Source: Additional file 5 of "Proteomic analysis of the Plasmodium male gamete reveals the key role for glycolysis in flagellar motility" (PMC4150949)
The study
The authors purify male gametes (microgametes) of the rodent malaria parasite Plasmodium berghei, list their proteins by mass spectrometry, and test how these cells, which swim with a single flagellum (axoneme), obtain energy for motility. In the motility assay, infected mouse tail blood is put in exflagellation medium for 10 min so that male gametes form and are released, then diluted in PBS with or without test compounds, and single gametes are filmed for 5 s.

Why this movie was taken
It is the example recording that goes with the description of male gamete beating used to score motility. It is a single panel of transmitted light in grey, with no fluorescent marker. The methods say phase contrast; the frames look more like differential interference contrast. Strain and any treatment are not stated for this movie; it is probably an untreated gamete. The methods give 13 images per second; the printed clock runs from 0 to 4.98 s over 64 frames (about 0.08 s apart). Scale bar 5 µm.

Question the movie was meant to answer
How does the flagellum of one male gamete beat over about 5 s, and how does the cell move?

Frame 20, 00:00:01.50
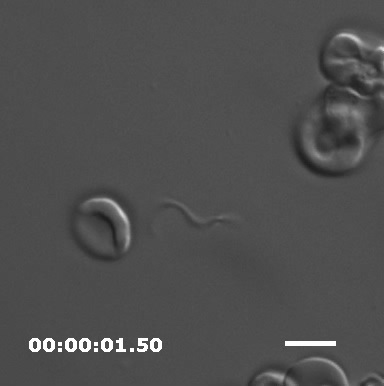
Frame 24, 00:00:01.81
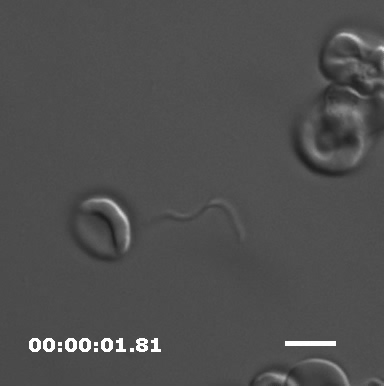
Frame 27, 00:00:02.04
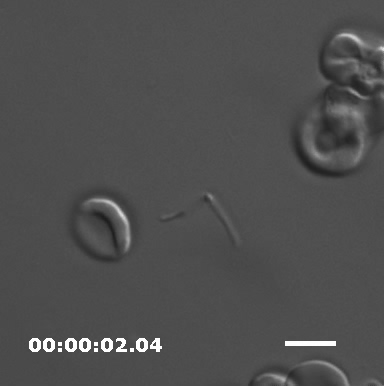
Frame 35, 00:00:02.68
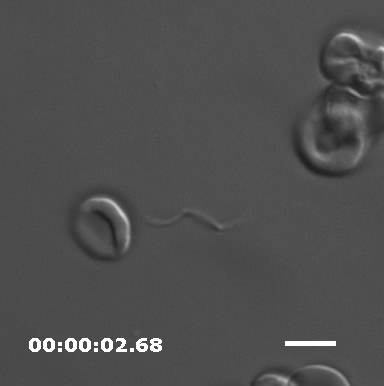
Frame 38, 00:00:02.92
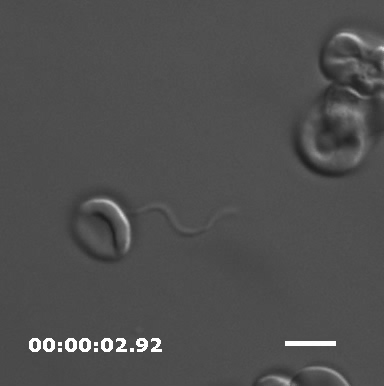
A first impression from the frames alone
The gamete reverses its swimming direction, probably because its bending wave reverses along the axoneme. At matching beat stages (0.54, 1.50 and 2.37 s) both ends lie progressively farther from the red cell, in the same direction as the far end points and opposite to the visible bend travel. After 2.60 s the whole cell moves the other way, about four times faster, with its other end leading. It does not turn round: the same end stays nearest the red cell through the switch. A smooth flagellum normally moves opposite to its wave, so one phase probably runs base to tip and the other tip to base. The frames show reversed travel; wave reversal is inferred and only weakly supported by bends apparently moving rearward in frames 61-64. A two-way axoneme might let a gamete back out of dead ends among blood cells.

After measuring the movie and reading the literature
One malaria sperm cell swims both ends first
In the one film available, one malaria male gamete creeps one way during its slow beat and then swims several times faster the opposite way with its other end in front and without turning round, which suggests, but does not directly show, that its bending wave changed direction.

What cannot be tested comes first. At 13 frames per second the fast wave moves close to half a cycle per frame, so its direction is not readable. There is one gamete, one reversal and no second movie, and no marker of the basal body. The claim below is about this cell only.

The male gamete is almost nothing but a flagellum, with no head to show its front. The authors use this film to illustrate two beats, slow for the first 2.5 s and fast afterwards. The first reader noticed that the cell also changes direction. I traced it in 51 of 64 frames and find the reversal real.

During the slow beat the centroid moves away from the red cell at 1.5 µm/s on average, mostly after about 1.2 s, for about 3 µm. From about 2.6 s it goes the other way at roughly 5-8 µm/s with the opposite end leading. Frames 32-34 show continuous ends and no turn. Neighbouring cells do not flow right and then left.

The slow wave's direction is plain. Bends run from the far end to the near end in 10 of 11 steps in frames 11-22 and 10 of 10 in frames 18-28, then stop progressing for about 0.4 s before the fast beat. A drag calculation from these shapes gives motion of the observed sign but too weak, and its step-by-step predictions fit poorly, even negatively in some windows. For part of the first second the wave ran with little advance. Release from the red cell or tilt may therefore contribute.

For the fast wave two indirect arguments remain. Only a near-to-far wave gives thrust in the observed direction in the model. And near-to-far implies about 5.6 Hz, inside the paper's range, against about 7.2 Hz (averaging is mine); this is weak, because the paper's counts share the same frame rate. The rearward bends cited for frames 61-64 should be discarded. I put 0.8 on opposite wave directions in the two phases of this cell.

Not supported: which phase runs base to tip, and the use in backing out of dead ends.

The paper reports the slow-to-fast switch but not, in what I read, the change of direction, and says the meaning of the slow beat is unknown. The nearest paper I opened shows wave reversal in Leishmania; fly sperm travel tail first. I found no report for Plasmodium, but the 2013 holographic study could not be opened and Sinden and Croll was not read. A basal-body marker filmed at several hundred frames per second across many switches would settle it.

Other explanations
1. Passive flow or stage drift explains one displacement. For: bottom cells sink slowly; there is no good free tracer close to the gamete. Against: no neighbour moves right and then left; slow motion has the sign its wave predicts. Likelihood 0.05.

2. Fast U-turn or swapped end identity. Against: ends in frames 32-34 are continuous; a ~10 µm cell would have to turn within 0.08 s. Likelihood 0.03.

3. Same far-to-near wave in both phases, with near-end-first motion from an unusual 3D waveform or pull by the red cell. For: fast wave direction is not seen. Against: wrong sign in the drag calculation; fast motion starts before contact and continues past the red cell. Likelihood 0.10.

4. Slow displacement is partly release from tethering at the red cell, or tilt, not swimming. For: little net motion until about 1.2 s with the near end beside the red cell; apparent length varies 84-120 px; poor step-by-step force fit. Against: both ends advance at matched stages. Likelihood 0.15 for a substantial part; it would leave the slow far-to-near wave intact, so it overlaps with the main explanation.

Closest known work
Nearest opened: PMC5110981. Leishmania flagella switch between tip-to-base and base-to-tip waves and so change swimming direction. Same: one axoneme, two wave directions. Differs: organism, cell body, and an asymmetric reverse beat that turns the cell. Left as new: a reversal of travel without turning in one headless Plasmodium gamete, coinciding with the known slow-to-fast switch.
PMC4150949 (source, opened): same movie, slow-to-fast switch; no reversal.
PMC3098850 (opened): Drosophila sperm travel tail first. Same: tail end can lead. Differs: animal sperm, no slow/fast switch.
PMC2944832 (opened): P. berghei PF16 gametes, frequency, amplitude, speed; no reversal in the passages found.
PMC4835847 (opened): microgamete speed 5 µm/s, red cells as barriers; no reversal in the passages found.
PMC4441282, PMC6696982, PMC10719364, PMC8853644, PMC10309588, PMC12223287, PMC4743101 (opened by keyword only): no reversal found.
Not read: PMC3839686 (Wilson 2013, holographic microscopy of P. berghei gametes; not in the open collection) and Sinden and Croll, cited for the two beats. Either could contain the reversal.
PMC9536576 (abstract only): trypanosome dynein light chain and directional motility.

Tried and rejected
Recovering fast-wave direction from phase steps, tangent-angle lag correlation and curvature kymographs: all aliased. The lag correlation averaged +0.144 (frames 34-44) and +0.157 (56-64) body lengths, nominally near-to-far, but single steps run from -0.42 to +0.42, the search limit, so it is not counted as support. First traces cut corners and were replaced. First bottom-cell drift measurement was rejected and remeasured below the scale bar. Blob tracking uninformative. Frame-by-frame force prediction correlated poorly or negatively. Frames 1-3, 45-53 and 55 were not traced (blur or overlap with the red cell).

